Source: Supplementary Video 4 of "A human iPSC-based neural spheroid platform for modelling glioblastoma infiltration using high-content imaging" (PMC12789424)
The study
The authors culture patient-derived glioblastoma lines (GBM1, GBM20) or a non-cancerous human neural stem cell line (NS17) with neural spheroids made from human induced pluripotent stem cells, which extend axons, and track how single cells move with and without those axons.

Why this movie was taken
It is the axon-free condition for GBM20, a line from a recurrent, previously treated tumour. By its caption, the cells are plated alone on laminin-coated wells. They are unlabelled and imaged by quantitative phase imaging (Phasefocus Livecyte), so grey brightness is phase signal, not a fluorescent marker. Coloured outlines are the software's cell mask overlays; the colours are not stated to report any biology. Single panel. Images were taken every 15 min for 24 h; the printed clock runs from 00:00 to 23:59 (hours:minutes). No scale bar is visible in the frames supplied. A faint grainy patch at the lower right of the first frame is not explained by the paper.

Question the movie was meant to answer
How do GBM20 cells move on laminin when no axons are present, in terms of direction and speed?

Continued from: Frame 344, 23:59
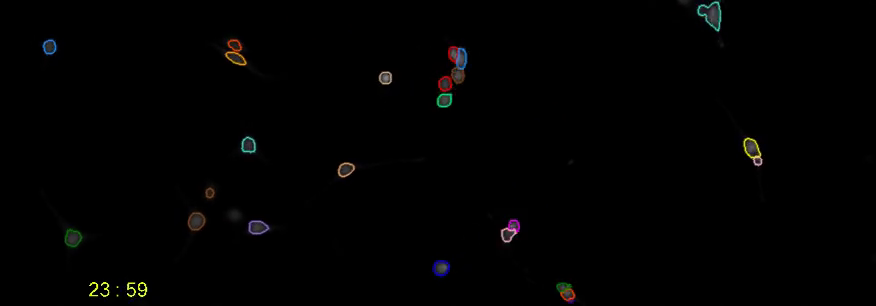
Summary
GBM20 cells on laminin probably move by extending and gripping with a process, then contracting to bring the soma along. At 00:00 some were already polarised and others round. Many cells stayed nearly in place for 24 h: two isolated mid-field cells ended within a small fraction of a soma-length of where they began, and the bipolar cell and several lower-left neighbours moved less than about one. A mobile minority, mostly in or near groups, moved in bursts. One reversed by 01:14 and travelled away again by 02:44. A long-anchored upper-left cell was drawn into its process by 05:59, then reversed after about 08:59. In the lower cluster, two overlapped cells separated at 08:59; a touching pair moved together around 11:29 and came apart by 12:59; another pair travelled at 17:14, broke up by 18:29 and probably re-formed at 20:59. Cells repeatedly left and rejoined the upper-middle group, so contacts were reversible and neither repulsion nor attraction was a consistent rule. One bright round cell there thickened from 21:14 and probably divided between 21:44 and 22:44, raising that group from five cells to six, though overlapping cells separating remains possible. The mobile-anchored contrast persisted to 23:59.

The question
Largely answered for direction, partly for speed. Without axons, GBM20 cells showed no common direction: mobile cells turned, reversed and returned, while a few made short straight runs along their own processes or in pairs. Elongated cells pointed every way, whereas in the companion GBM20 movie with axons most elongated outlines (about six in ten) lie within 15° of the axis along which most axon bundles run, against about one in six here. Speed was uneven: many cells barely moved, some crept, and mobile ones covered up to about three soma-lengths in 15 min between pauses. The clearest evidence is the out-and-back travel at 00:44–02:44, 05:59–11:29 and 17:59–19:59, and the anchored cells in the 00:00, 12:59 and 23:59 frames. Another patient-derived line on laminin, tracked every few minutes, mostly turned by less than 90° and kept its heading better than on fibronectin (PMC13606977), so short-range persistence may exist below this movie's 15-min interval. Without a scale bar, absolute speed cannot be given, and changing outlines make some identities uncertain. The orientation comparison comes from one movie of each kind, may include outlined stretches of axon, and does not measure axon effects on speed.

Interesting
Long processes may be reusable tracks: the upper-left soma slid along its process and later back (05:59–11:29). Confidence is moderate, since flattening could mimic the first stage. Other glioma lines forced into a bipolar shape also shuttle, driven mainly by actomyosin in U87 and by dynein in C6 (PMC3972233), so the motor here cannot be assumed. Sever the process by laser, or inhibit myosin II or dynein, while imaging actin, microtubules and the nucleus.

Having neighbours does not by itself make a cell mobile. The upper-middle and lower cells were mobile in groups, but lower-left cells one to three soma-lengths apart stayed anchored for 24 h, and the isolated upper-left cell wandered over about two soma-lengths. Actual contact, cell state or cell-cycle stage may matter more than distance; causality is uncertain. Seed at several densities, relate each cell's speed to contact and neighbour distance, and test conditioned medium and N-cadherin blockade.

Small bodies followed the former rear partner and were gathered in (12:59–14:59), with similar behaviour later. They could be tethered tail swellings, migrasome-like structures or blebs. Confidence is moderate that they were attached, low on identity. Migrasomes form as swellings of retraction fibres (PMC9950420) and are usually released or taken up by other cells (PMC7617726), so being reeled in fits tail material better. Membrane dye would reveal tethers; tetraspanin-4 and annexin V could help separate migrasomes from apoptotic fragments.

